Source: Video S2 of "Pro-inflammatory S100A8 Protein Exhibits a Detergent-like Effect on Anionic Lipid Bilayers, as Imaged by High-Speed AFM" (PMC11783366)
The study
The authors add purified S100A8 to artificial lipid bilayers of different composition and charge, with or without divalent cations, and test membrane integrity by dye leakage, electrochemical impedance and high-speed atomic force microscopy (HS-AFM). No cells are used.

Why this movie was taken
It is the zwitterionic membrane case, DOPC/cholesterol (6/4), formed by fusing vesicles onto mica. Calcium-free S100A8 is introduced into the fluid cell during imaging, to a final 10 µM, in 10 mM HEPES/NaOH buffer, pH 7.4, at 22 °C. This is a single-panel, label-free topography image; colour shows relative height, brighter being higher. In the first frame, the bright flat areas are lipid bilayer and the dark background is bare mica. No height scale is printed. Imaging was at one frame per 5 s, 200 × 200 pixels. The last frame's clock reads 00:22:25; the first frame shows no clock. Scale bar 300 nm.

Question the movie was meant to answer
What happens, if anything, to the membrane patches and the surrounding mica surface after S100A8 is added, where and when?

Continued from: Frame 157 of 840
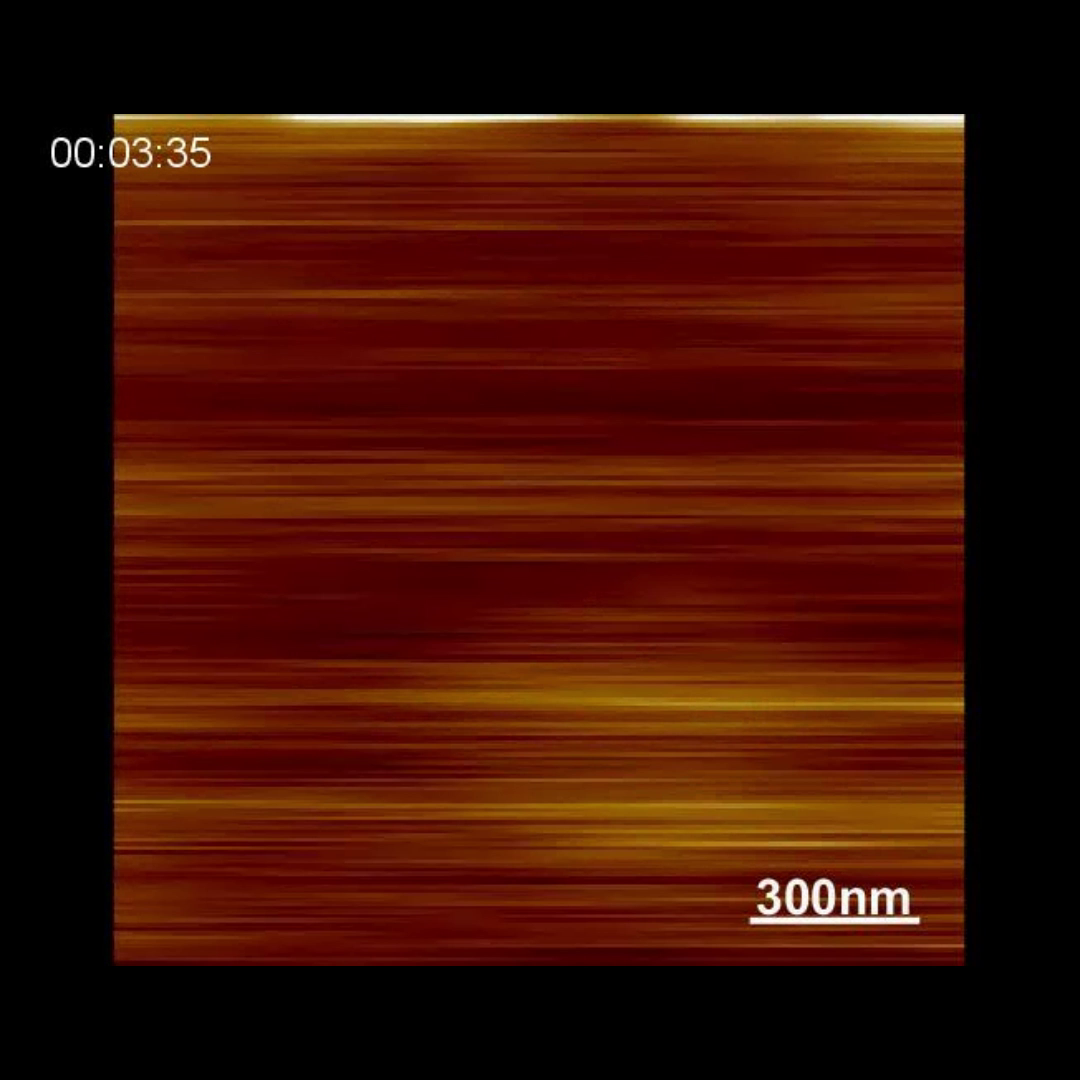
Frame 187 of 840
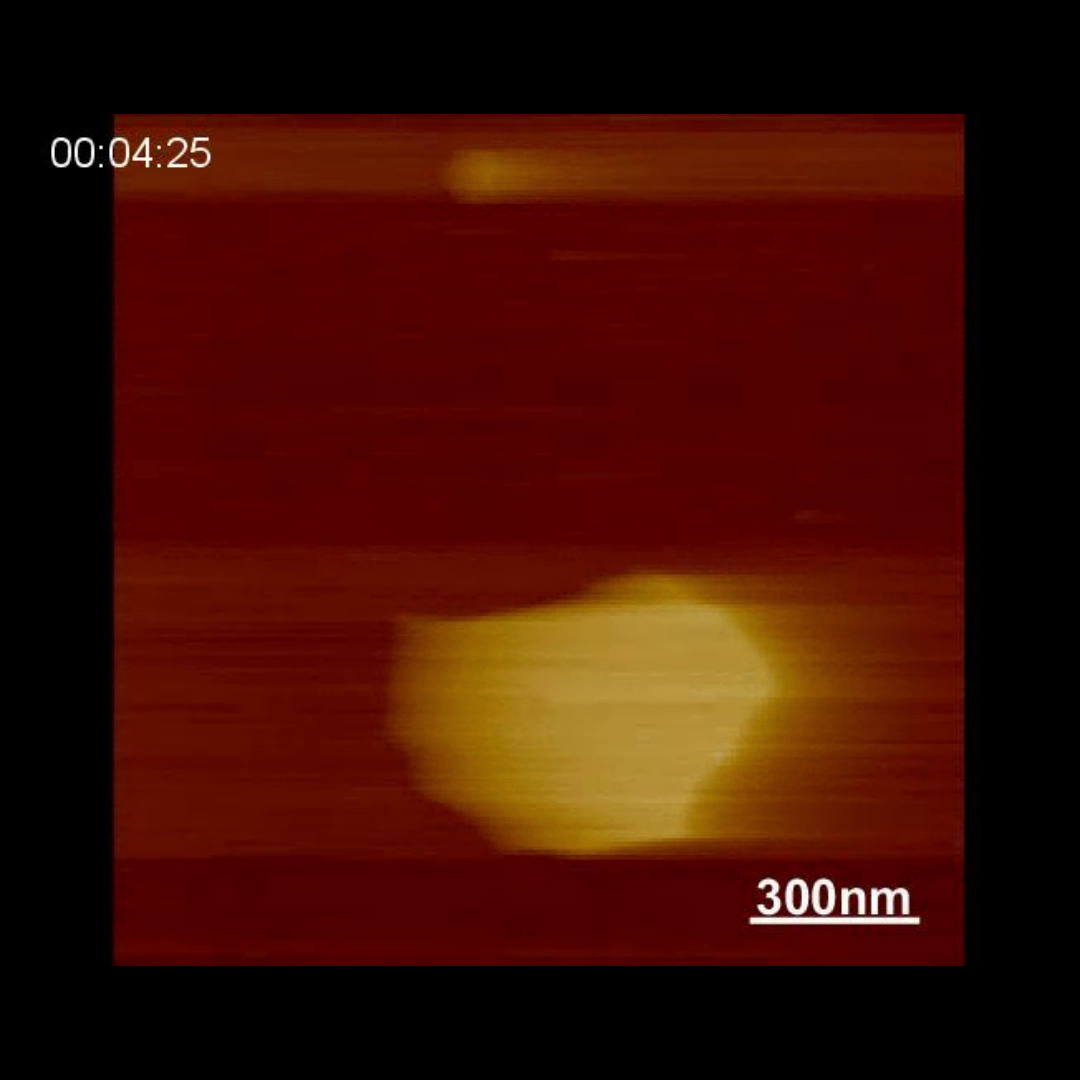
The bilayer has come through the disturbance as one continuous patch, so losing contact with the tip did not mean losing membrane. The large DOPC/cholesterol patch re-emerges faintly at 3:40 and clearly by 4:00, with the same right corner and concave lower right edge as at 3:15, and the small patch survives too. The bilayer's apparent gain in height between 3:50 and 4:00 is recovering tracking, not thickening or a protein coat.

Slow rim loss then continues: by 4:25 the upper left edge slopes inward where it had been nearly straight, and the lower left edge is slightly more indented. This matches the earlier edge-driven retreat between pinned points, so S100A8 is still not needed to explain it. No large hole opens in the interior.

The mica shows only sparse, short-lived streaks, with no build-up of protein clusters. The tip still lags at rims, so small pores, mobile protein or a thin even layer could escape detection.

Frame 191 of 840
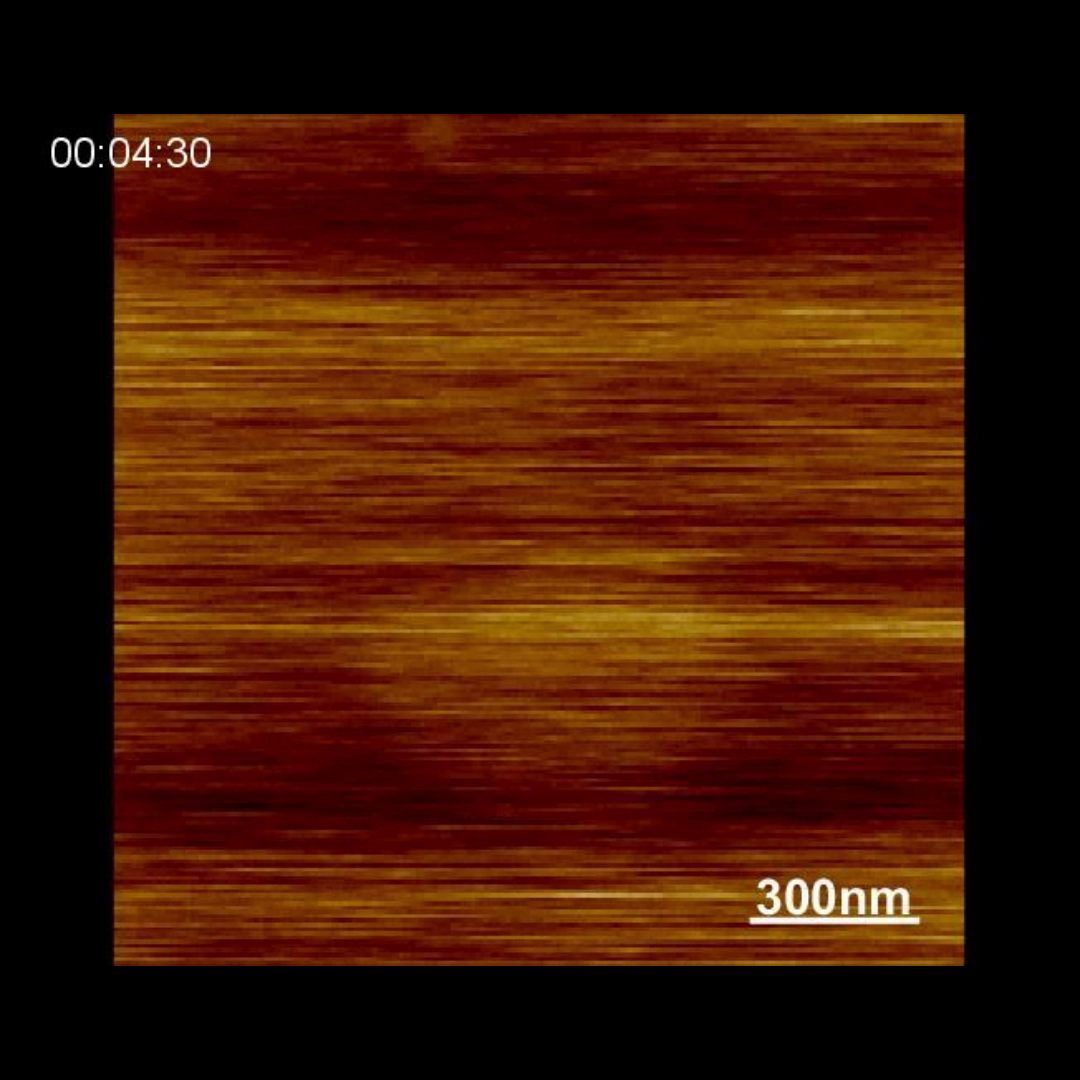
The membrane is probably still in place, but its condition cannot be judged in this scan because the tip has abruptly lost close contact again. A faint, broad rise remains where the large DOPC/cholesterol patch lay, and an even fainter one near the small patch. Both seem displaced the same way from their 4:25 positions, which suggests drift of the whole field rather than lipid moving. Going from a clear, continuous patch to streaks within 5 s, over mica and bilayer alike, is not how a membrane would thin or dissolve.

The streaks are therefore not S100A8 coating the mica, and the missing rim is not lipid loss. A retracted or readjusted tip would explain this, as would another disturbance of the fluid. Since contact has now failed repeatedly, a lost surface alone cannot date the protein's arrival; the start of the clock remains the best guide. The patch at 4:25 is the reference for any later damage.

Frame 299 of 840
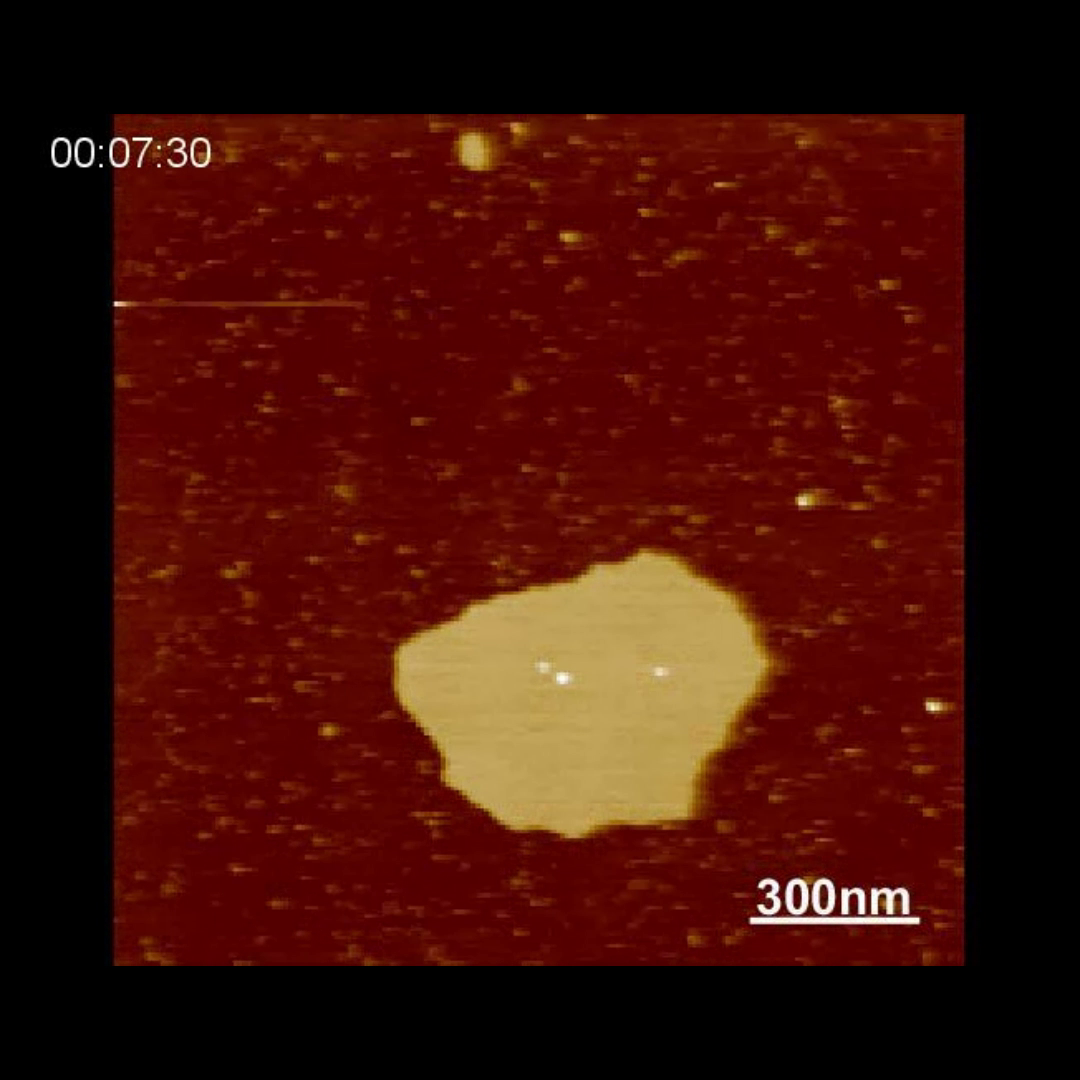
S100A8 is probably now collecting on the exposed mica, several minutes after its likely addition at the start of the clock, while leaving the face of the neutral bilayer alone. When sharp tracking returns, deposits already cover about twice as much of the mineral at 4:50 as at 2:10, although a changed tip may contribute. They then multiply, from about 80 at 5:00 to 200 by 7:30 over the same stretch of mica, far from the membrane as well as near it. Many are short streaks that do not recur in place, as expected for small, weakly held particles moving under the tip. Shed lipid could contribute, and height cannot prove identity.

The DOPC/cholesterol interior remains level, with no resolved pores and no comparable specks. Three anchored particles keep their spacing. The fourth, about 35 nm inside the lower right rim at 2:20, is lost by the time that retreating rim has come within about 20 nm of its place.

Rim loss is slowing: the large patch, about 8% smaller at 4:45 than at 2:20, loses only another 6% from 5:00 to 7:30. The small patch shrinks from roughly 90 to 60 nm across, the same size-dependent loss as before.

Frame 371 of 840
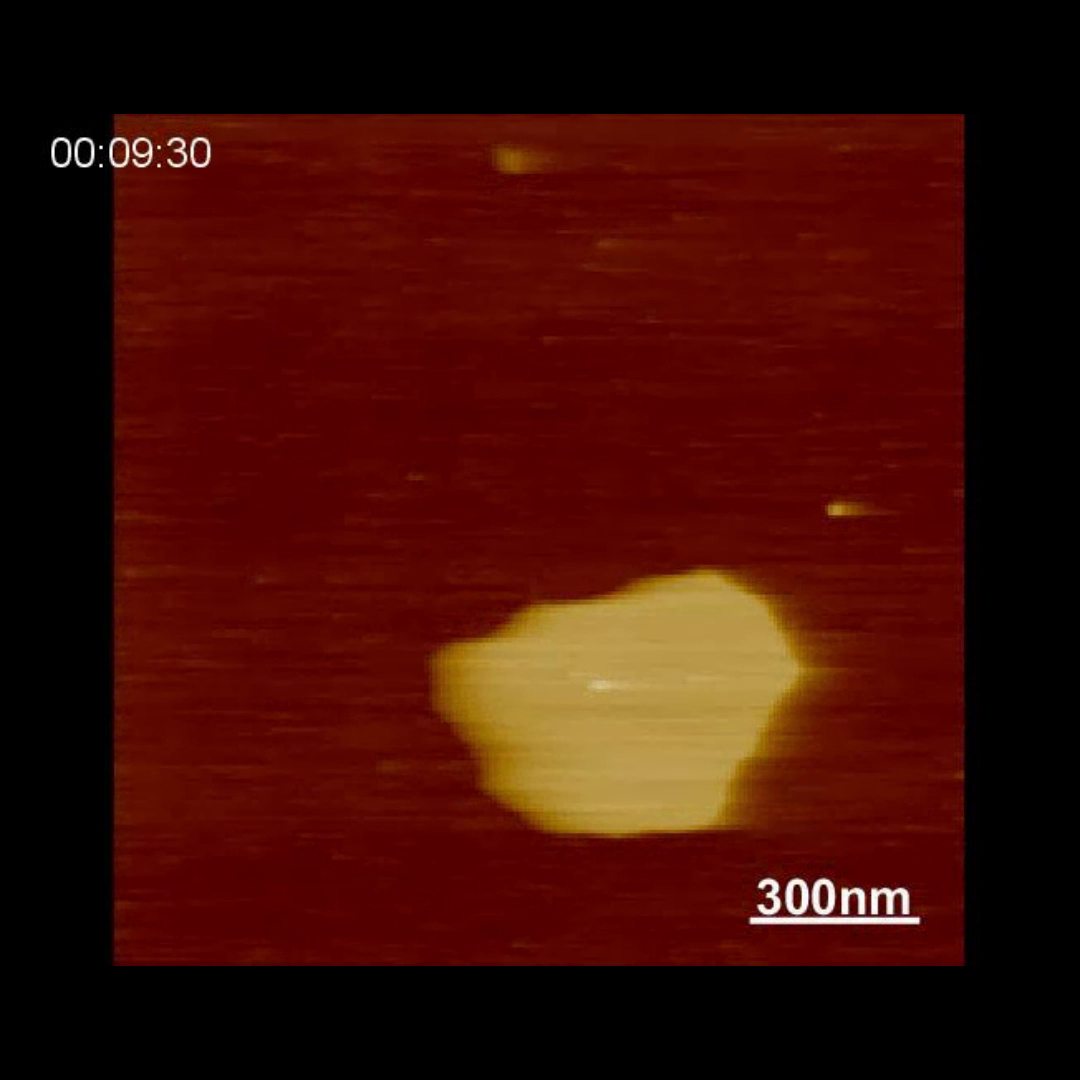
S100A8 is probably still accumulating on the bare mica, now as a finer, more crowded layer. Between 7:30 and 8:50 the scattered specks give way to a denser, low grain around the patches, most evident at 9:10 below the large patch, where the tip still tracks well. Crowding of small adsorbed proteins would do this, though a changing tip force could also make the specks look finer. By 9:30 poor tracking has erased the grain and smeared the rims, so the clean-looking mica does not mean the protein has desorbed.

The neutral DOPC/cholesterol bilayer remains continuous. Its three particles keep their spacing to 9:10, and no pores or matching grain are resolved on its surface. A shallow bay opens in the upper left rim by 7:50 and persists through 8:50, while the right corner holds. This is the same local retreat seen before the mica filled, so it still gives no evidence that S100A8 attacks the rim.

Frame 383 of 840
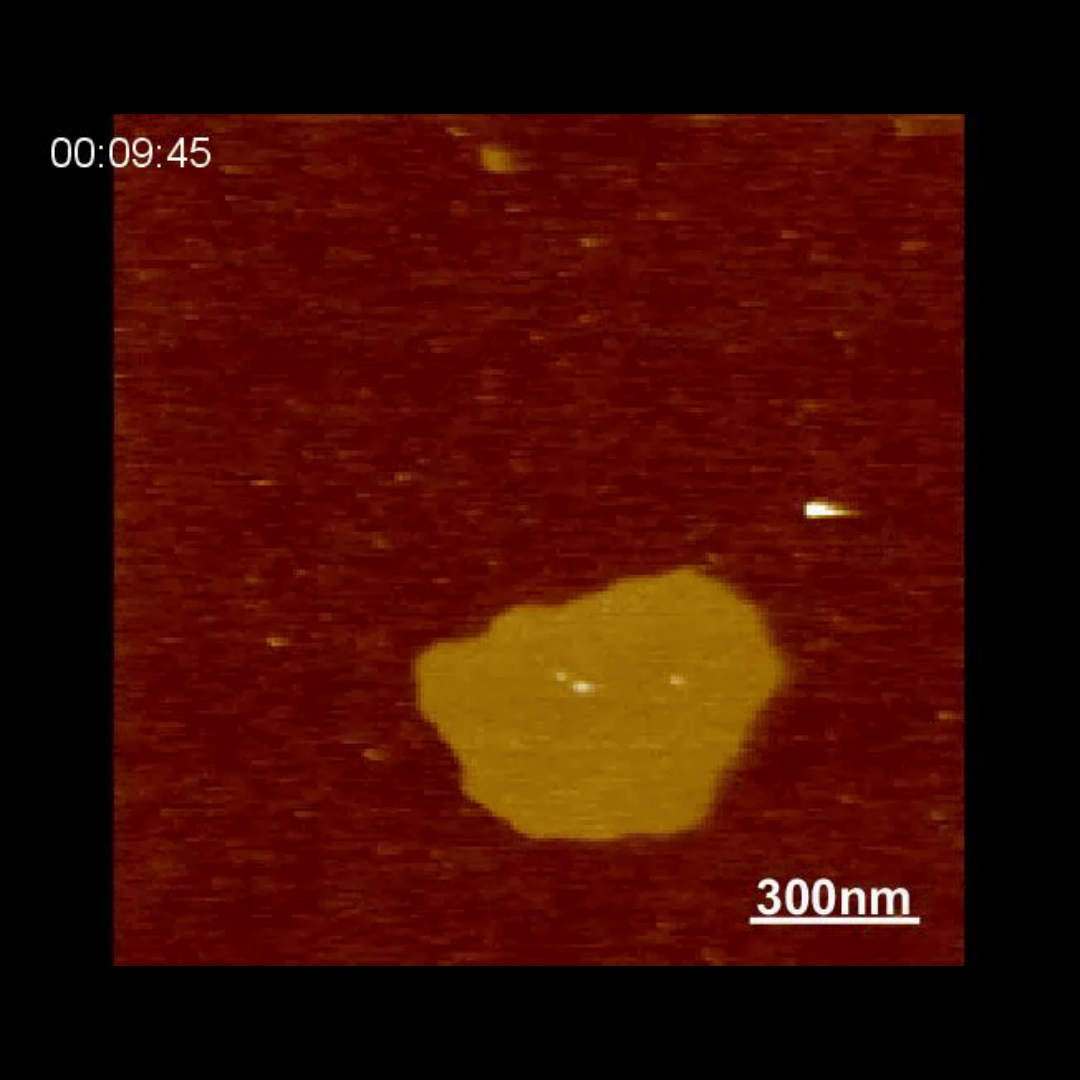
S100A8, or whatever forms the grain, has stayed on the mica, and the neutral bilayer beside it is still intact. Once the tip tracks well again, low, crowded grain reappears across the mineral, too soon after 9:30 to be a new layer, so it was hidden rather than lost. The scan area is also moved briefly, and the same grain covers mica about 600 nm farther out. Because that mica was outside the usual scan area, adsorption from solution fits better than debris made by the tip, though the identity is still inferred.

The large DOPC/cholesterol patch keeps its outline, including the upper left bay, and its three anchored particles keep their spacing. No pore or matching grain is resolved on it. Another bilayer patch that comes into view at 9:30 also has a smooth, unbroken visible rim. From the moment the scan is moved, however, both membranes stand clearly less far above the mica than at 9:10. A drop within one scan is too sudden for protein growth or thinning, so a reset tip force is the likelier cause, perhaps now letting a soft layer on the mica stand undisturbed. The brief brightening at 9:40 and the spur at the upper right are offset and repositioning effects, gone by 9:45.

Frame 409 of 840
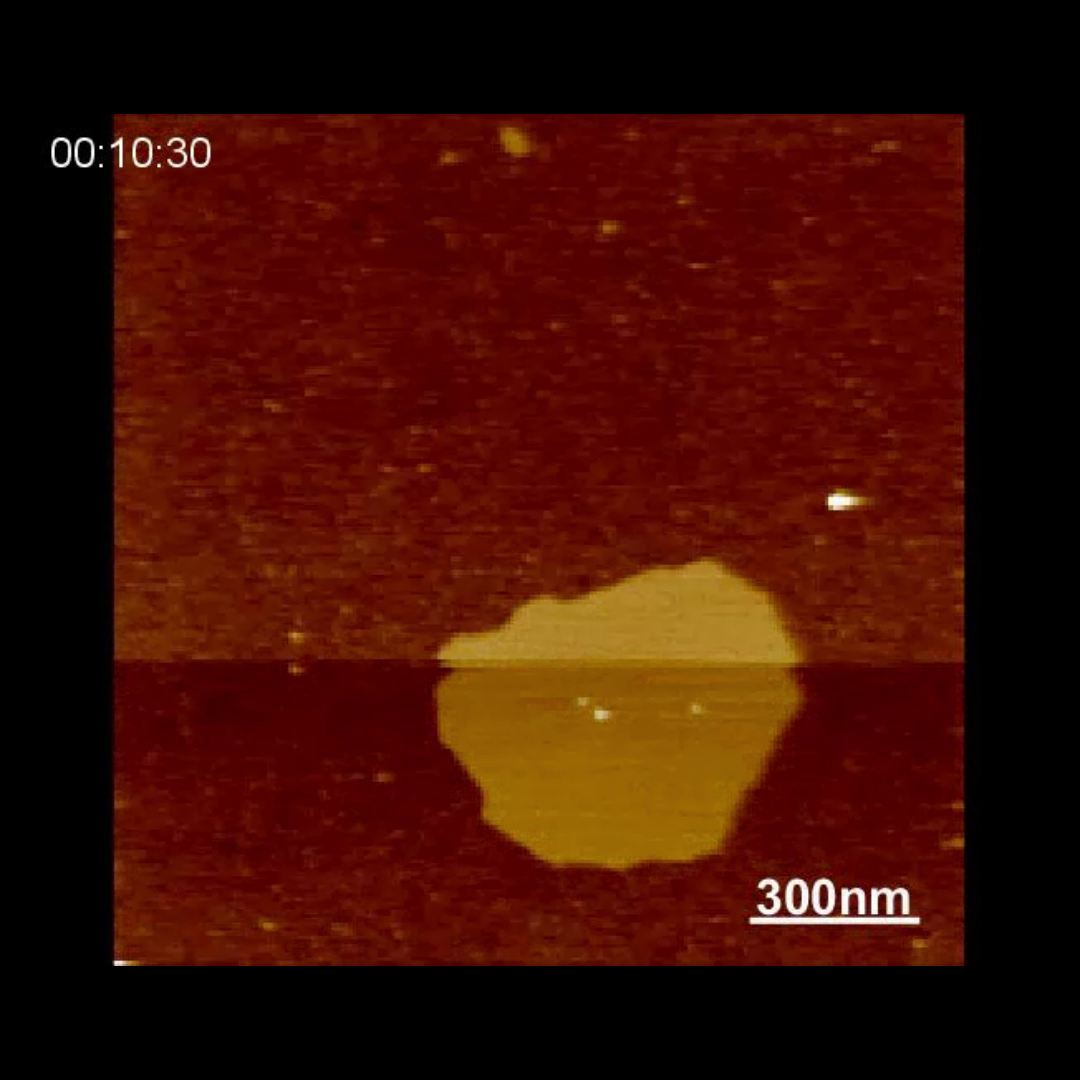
S100A8, if it is what forms the grain, stays on the bare mica, and the neutral bilayer remains sealed and uncoated. From 10:00 to 10:20 the tip tracks sharply, and fine grain fills the mineral right up to the patch rim. The DOPC/cholesterol face stays level, without pores or matching grain. That contrast within a single scan is better evidence for selective adsorption than the earlier blurred views, though a thin, even or mobile layer on the lipid could still go unseen. The grain sharpens along with the rim, so its apparent increase since 9:45 need not mean new binding.

Rim retreat is too slow to measure over these 45 s: the upper left bay persists, and the three anchored particles keep their spacing. At 10:30 a mid-scan jump lowers mica and membrane together and images one mica speck twice, so the bilayer has neither thinned nor grown longer. The small patch also survives.

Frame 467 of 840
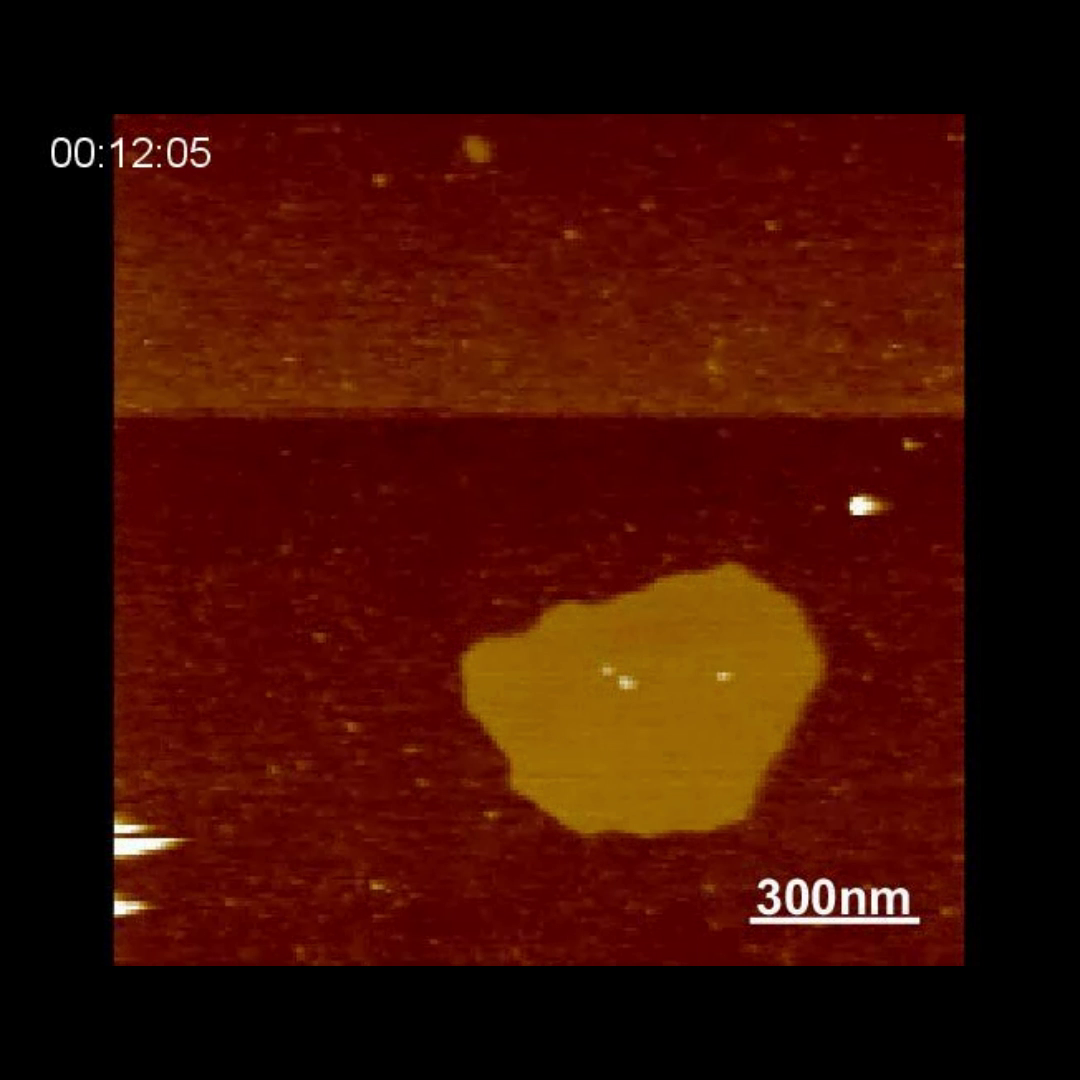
The neutral bilayer's rim looks close to steady state, beside mineral that probably holds adsorbed S100A8. From 10:45 to 12:05 the large DOPC/cholesterol patch stays about 645 nm wide and its upper left bay and right corner hold. Rim loss has therefore nearly stalled. That argues against continuing attack on the edge, although a limited stripping that has run its course, or deposits now bracing the rim, would look the same. Its three particles keep their spacing, and no pore or grain is resolved on its face.

The mica keeps its low grain without clear gain in texture, yet the membrane's step above it is slipping by roughly a tenth, which could mean the layer is still slowly filling in. At least one taller speck recurs in place from 10:30 to 11:50, so some deposits are now held more firmly than the short-lived streaks at 7:30. The very tall objects appearing at the left edge are drifting into view and may be vesicles or aggregates, not new growth. The small patch's apparent sideways jump at 12:05 is shared by a nearby speck above the mid-scan break, so it did not slide.

